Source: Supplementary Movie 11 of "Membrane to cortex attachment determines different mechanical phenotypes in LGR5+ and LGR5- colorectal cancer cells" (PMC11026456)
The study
The authors use human patient-derived colorectal cancer organoids in which tdTomato is driven from the endogenous LGR5 promoter, so LGR5+ (cancer stem) cells fluoresce. They compare the mechanical behaviour of LGR5+ and LGR5- cells and test the part played by attachment of the plasma membrane to the actin cortex.

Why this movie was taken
Organoids were given a doxycycline-inducible synthetic linker (iMC-linker) that ties the membrane to the cortex, mimicking the tethering activity of ERM proteins. Single LGR5+ cells, with or without the linker, are squeezed between two parallel non-adhesive surfaces (4.5 µm apart in the text). Red: LGR5+ cells (tdTomato). Blue: nuclei. Cyan is not explained in the caption; it is probably the linker (labelled with HaloTag Oregon Green), but the viability kit used in confinement experiments also has a green dye, so this is unsure. Grey: transmitted light. One panel, a frame every 5 min; printed clock from 0 to 65 min in the usable frames (caption: 70 min in total). Scale bar 25 µm.

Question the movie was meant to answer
How do LGR5+ cells with and without the synthetic linker respond to confinement, in shape, movement and survival?

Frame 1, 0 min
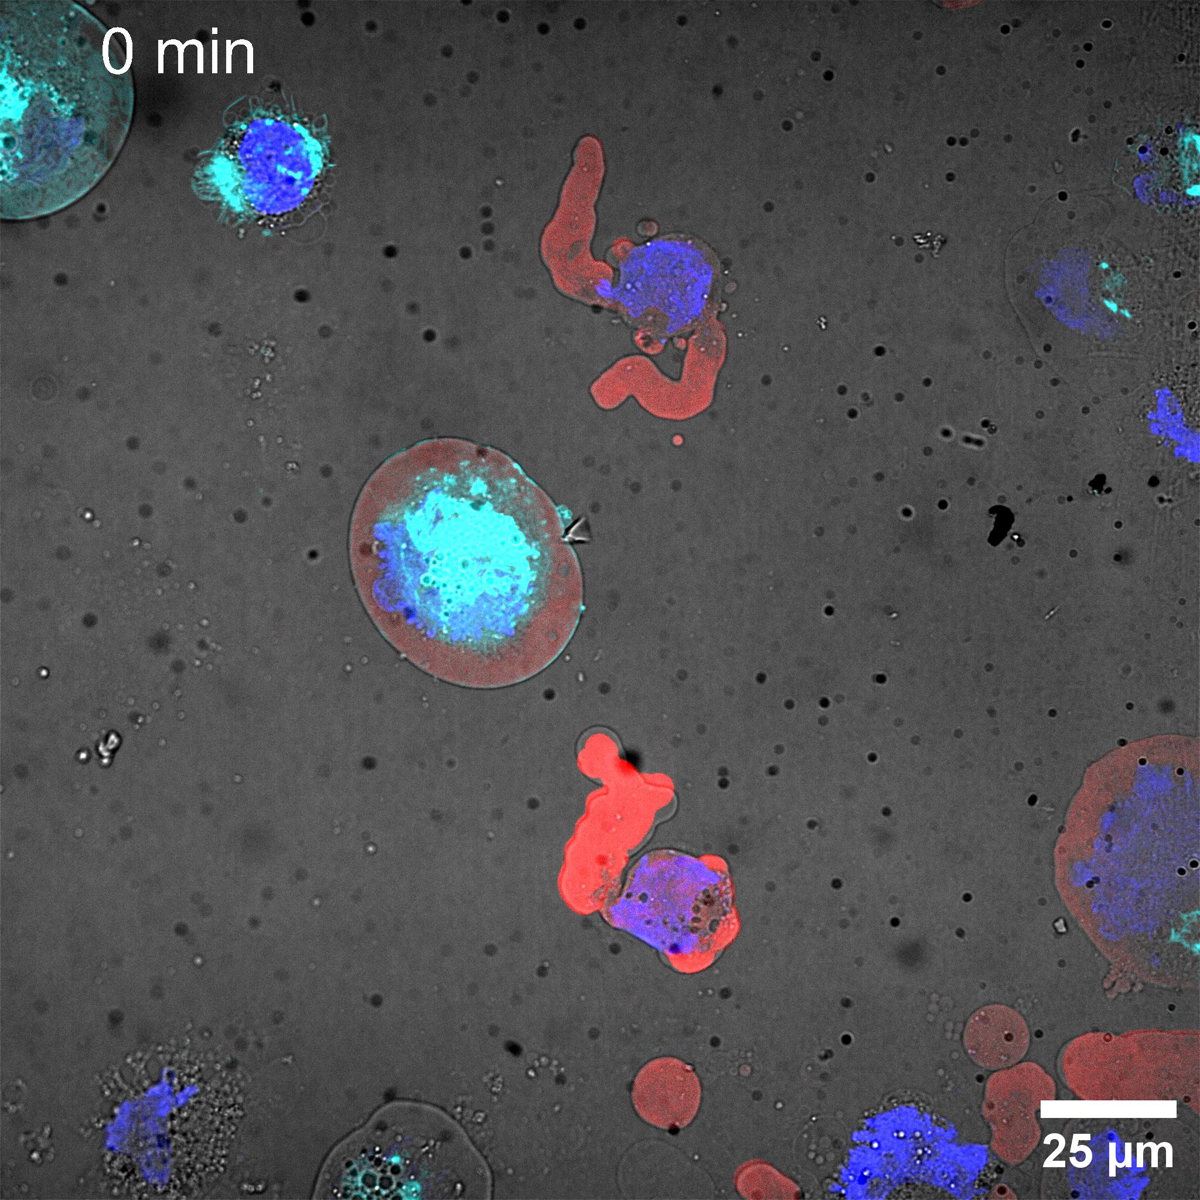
These are patient-derived colorectal cancer cells whose shape depends on a contractile actomyosin cortex beneath the plasma membrane. ERM proteins normally tether the two; where tethering fails, cytoplasmic pressure can push the membrane out as a bleb. The iMC-linker adds tethers, so squeezing single cells between non-adhesive surfaces tests whether attachment changes how LGR5+ cells deform, move and survive.

The cells are already confined at clock 0, so their initial flattening is not seen. Two cells without evident cyan have pushed tdTomato-filled cytoplasm into elongated, bleb-like protrusions, up to about 30 µm long, while the nucleus stays in a compact body. In the brighter cell, the transmitted-light outline and tdTomato disagree at the protrusion tips, probably because it moved between channel exposures. The strongly cyan cell instead forms a smooth disc over 40 µm wide, with a tdTomato rim around an irregular nucleus. If cyan is the linker, its thin edge signal fits membrane tethering, with a large pool also inside the cell. Yet a neighbour with little cyan is also disc-like, so shape alone does not establish linker status.

Some cells already look damaged, with ragged nuclei, granular remains and no visible tdTomato. Rounded tdTomato bodies without nuclei are probably blebs or shed fragments.

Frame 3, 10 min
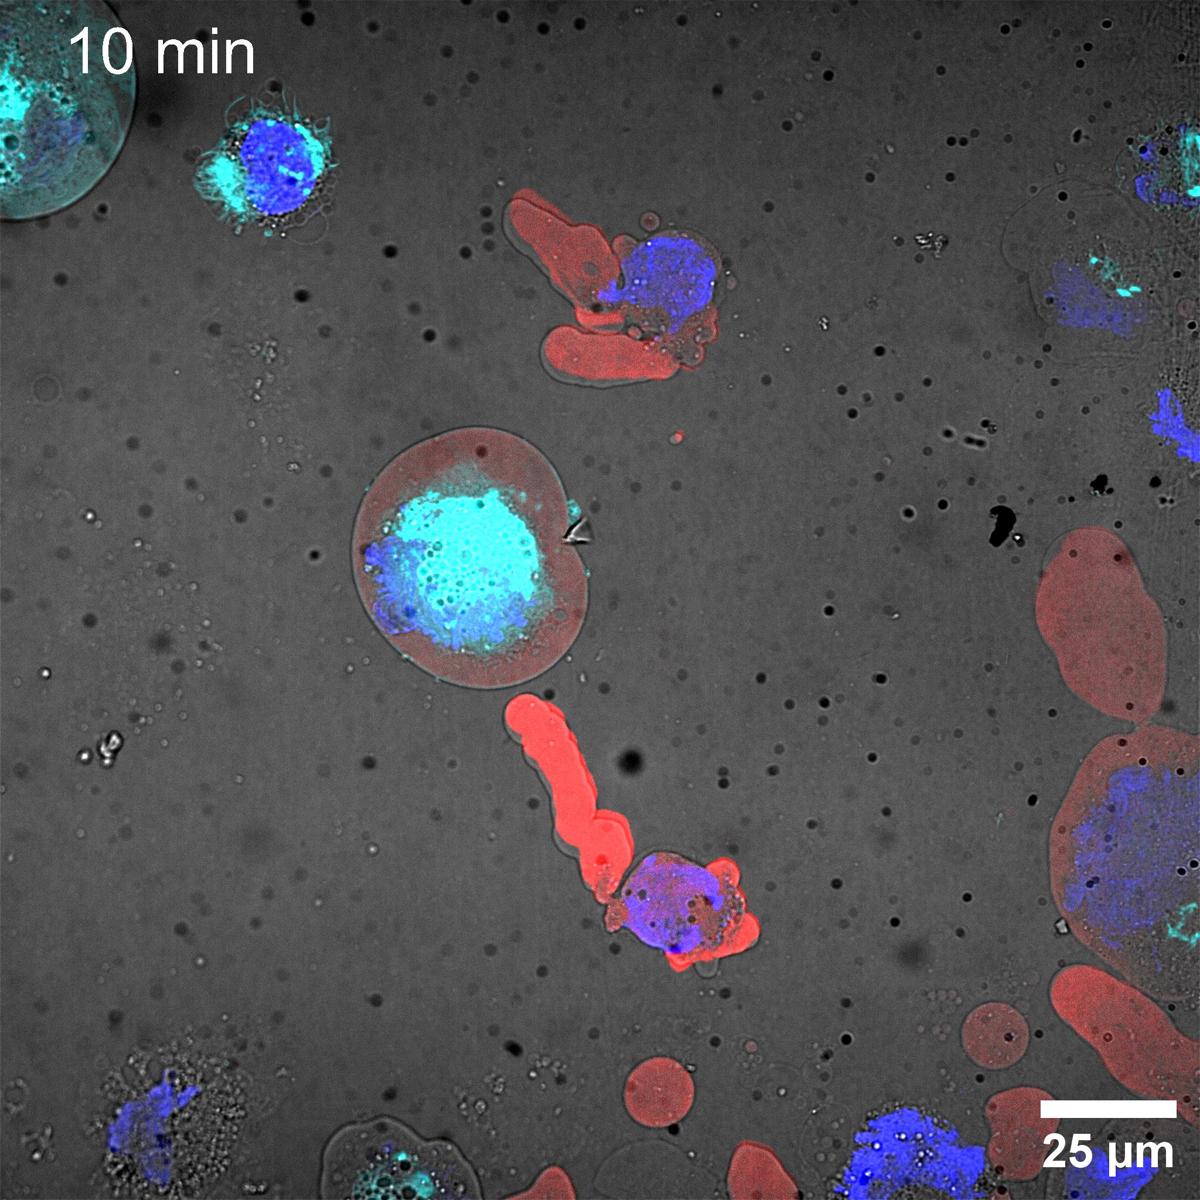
The cells without evident linker signal keep rebuilding their protrusions, so these are active blebs rather than bulges squeezed out once by the plates. The upper cell's two long arms become short, broad lobes by 5 min and re-extend in new directions by 10 min. The brighter cell replaces its branched lobe with a straight protrusion about 40 µm long. Actomyosin contraction probably drives cytoplasm into weakly tethered membrane. Neither nuclear body travels appreciably, as expected if blebs find little grip on non-adhesive surfaces.

The disc-shaped cell with little linker signal gains a tdTomato-filled lobe about 35 µm long between 5 and 10 min. A narrow neck suggests it bulged from that cell, though a fragment could have drifted in. If so, its earlier disc shape did not mean stable membrane attachment.

The disc with strong presumed linker signal makes no distinct bleb, but it is not static. One stretch of its free margin advances by about 4 µm between 0 and 10 min, and the widened rim holds tdTomato but almost no cyan, so cytosol may be pushing membrane out ahead of the linker there. Its internal signal gathers into a compact central pool, which could reflect cortical flow or organelle clustering.

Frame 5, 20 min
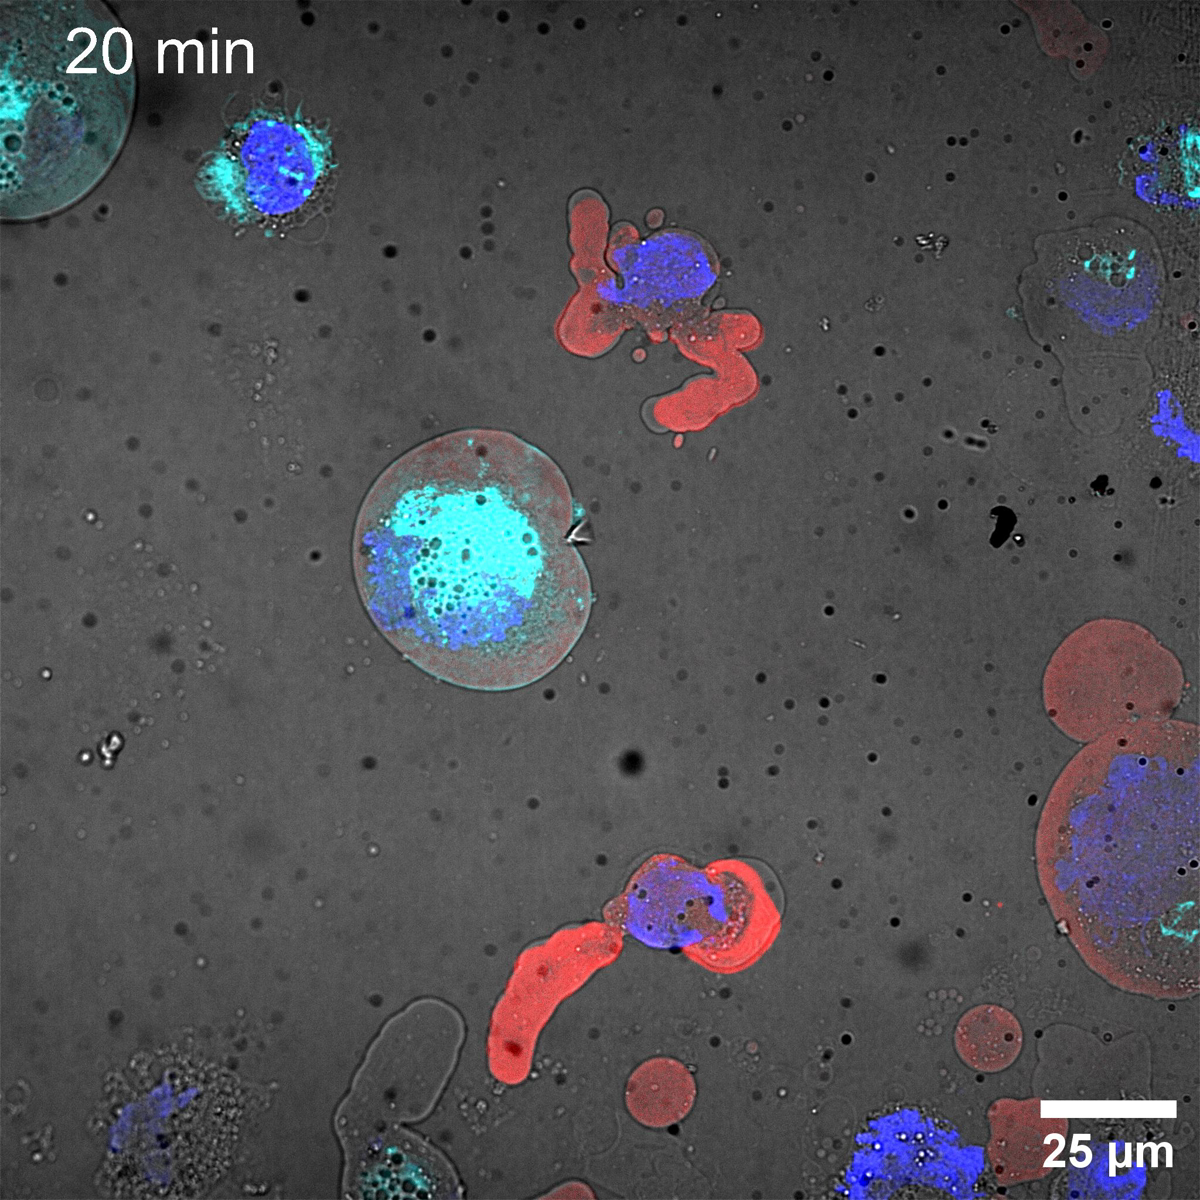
The bleb-rich LGR5+ cells keep redirecting cytoplasm without moving their nuclei appreciably. In the brighter cell, the long arm takes a new direction from a persistent narrow neck, while a broad second lobe swells on the opposite side by 20 min. The neck is probably a contractile constriction of cortex. The upper cell loses its lower arm, extends one on the other side by 15 min, then bends it back. Opposing, shifting protrusions give little net direction.

The weakly cyan disc's lobe changes from elongated to rounded while remaining at its neck, favouring a bleb over a drifting fragment.

The strongly cyan disc still makes no bleb, but its cyan redistributes. Until now scarce in the peripheral cytoplasm, the signal rises several-fold there by 15 min, and by 20 min a brighter line marks the edge. If cyan is the linker, a central pool has probably been released and is loading the membrane; leakage from internal stores is an alternative. A cyan-lined cleft in the free margin at 15 min largely relaxes by 20 min, so this edge is not inert. Its internal vacuoles enlarge, possibly from stress.

A cell without visible tdTomato but with internal cyan extends a clear lobe roughly 30 µm long. Blebbing is therefore not unique to LGR5+ cells, and internal cyan alone does not predict bleb suppression.

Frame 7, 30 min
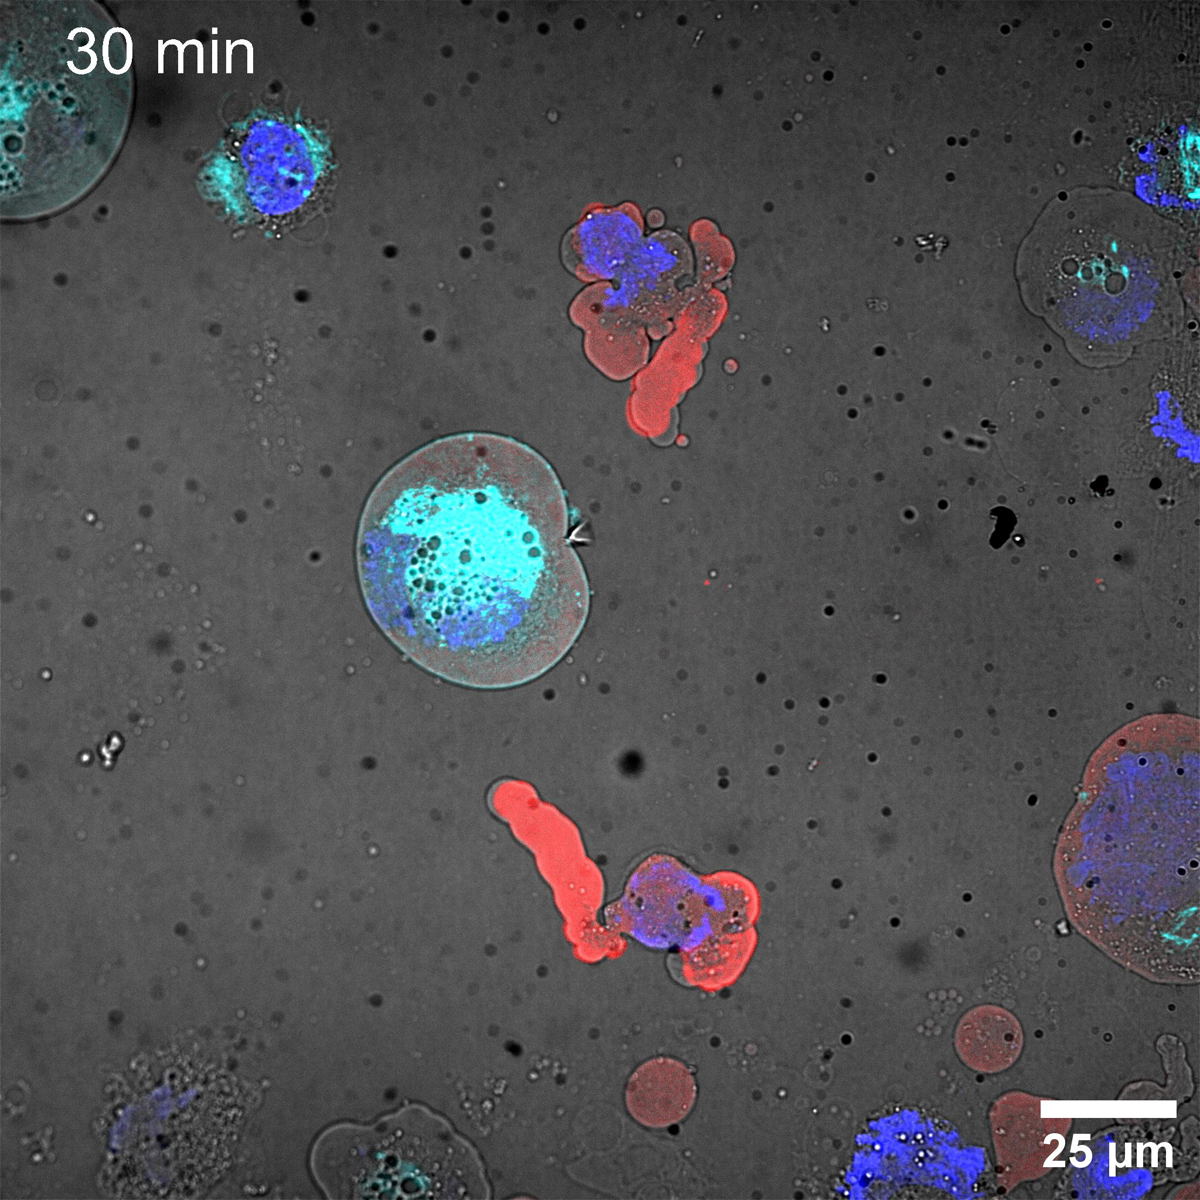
The bleb-rich LGR5+ cells are still contractile at 30 min, and confinement now reshapes a nucleus. The upper cell throws out a long arm by 25 min, then folds its protrusions back close to the body. Its nucleus changes from compact to irregular and shifts about 7 µm into a tdTomato-edged lobe, probably carried by cytoplasmic flow or cortical squeezing. The brighter cell's arm kinks, then points a new way from the same narrow neck, by swinging or by retraction and regrowth, while its nucleus stays put, so redirection still yields no net migration.

The weakly cyan disc loses its large lobe by 25 min; resorption is likely, though part of this cell is outside the field. Two tdTomato-negative cells with internal cyan also withdraw lobes into broader outlines, so their blebs are reversible.

The strongly cyan disc stays bleb-free and gains vacuoles. Its cleft is gone and its cyan edge strengthens into a nearly continuous line, as expected if linker is accumulating at the membrane. A separate notch, present since 0 min, persists where the margin meets a stationary refractile particle, so an obstacle probably explains that one.

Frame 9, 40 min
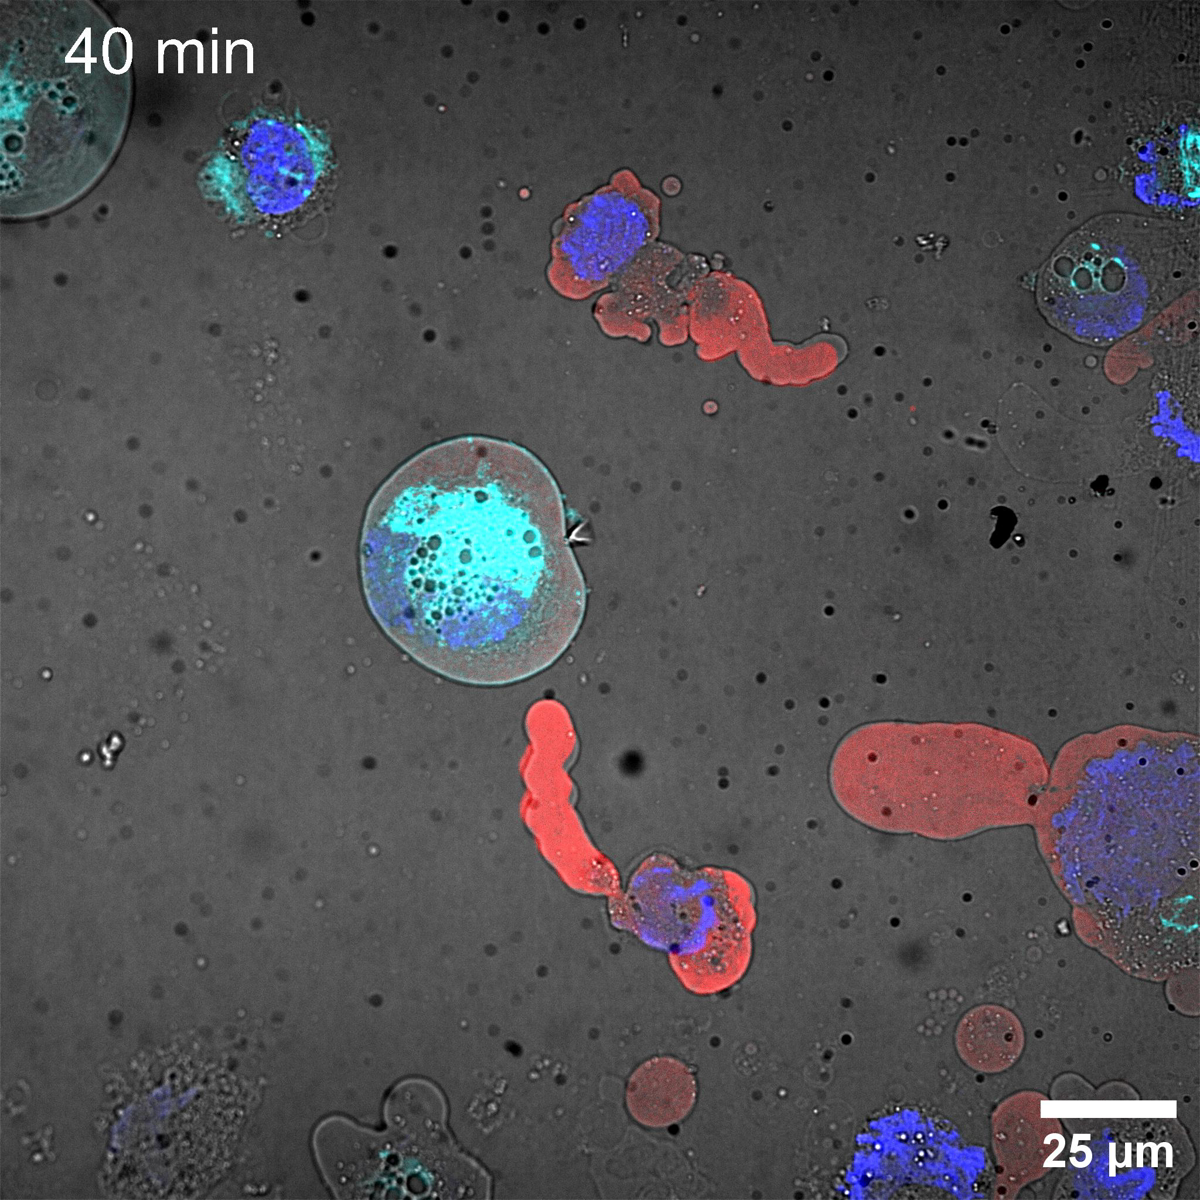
The weakly cyan LGR5+ disc now shows clearly that a smooth outline can be temporary. It makes several small marginal lobes by 35 min, then drives tdTomato-filled cytoplasm into one lobe about 40 µm long by 40 min. The lobe leaves through a narrow neck while the nucleus stays behind. A local loss of membrane-cortex attachment, or a break in the cortex, probably releases pressure there, confirming that this cell can bleb repeatedly.

In the upper cell, the nucleus moves another 5 µm and is compact again by 35 min, so its deformation was reversible but its displacement, about 12 µm since 20 min, was not. It has passed into what was a bleb and left the granular, probably organelle-rich cytoplasm behind. The cell then stretches out, with nucleus and tdTomato-filled arm at opposite ends. The brighter cell's arm shifts only slightly about its neck without carrying the body along.

The tdTomato-negative cells extend and withdraw large lobes within 5 min, so they too remain contractile. The strongly cyan disc stays bleb-free and draws in by about 5% of its area. Its notch shallows as the margin retracts around the fixed particle, as expected if the particle merely holds the edge back.

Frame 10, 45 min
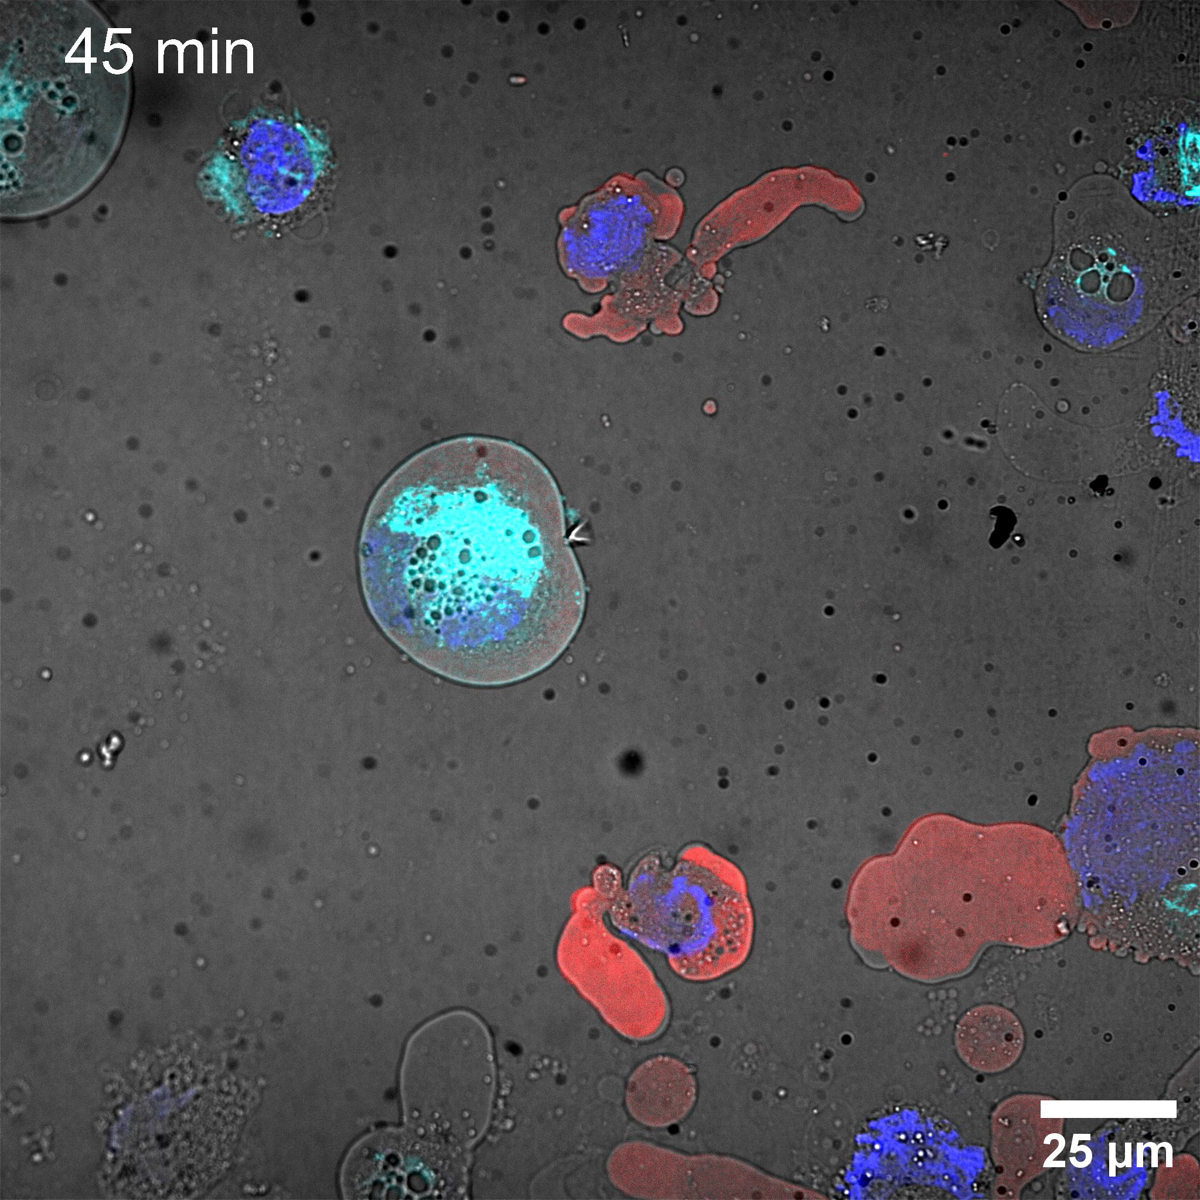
The weakly cyan LGR5+ cell is now emptying its cell body into its bleb, which suggests contraction of the whole cortex rather than only a local membrane failure. The lobe widens from about 20 to 30 µm and gains a scalloped front. Meanwhile the body's tdTomato rim thins and its lower margin becomes finely crenulated, as expected if membrane buckles over shrinking cortex. Nucleus and granules stay behind, so mainly fluid cytosol moves.

The brighter cell's long arm is replaced by a shorter, thicker lobe folded along the opposite flank, still joined near the same neck. The upper cell's arm likewise points a new way. At 5 min intervals, swinging and retraction with regrowth cannot be told apart. Neither nucleus travels appreciably.

Two tdTomato-negative cells extend clear lobes again. The strongly cyan disc barely changes, even in its vacuole pattern. It keeps about two-thirds of its starting tdTomato signal, so it has not lysed, but its quiet could reflect tethering, weak contractility or both: in fibroblasts and mouse embryonic stem cells the iMC-linker itself lowers cortical tension (PMC13545285).

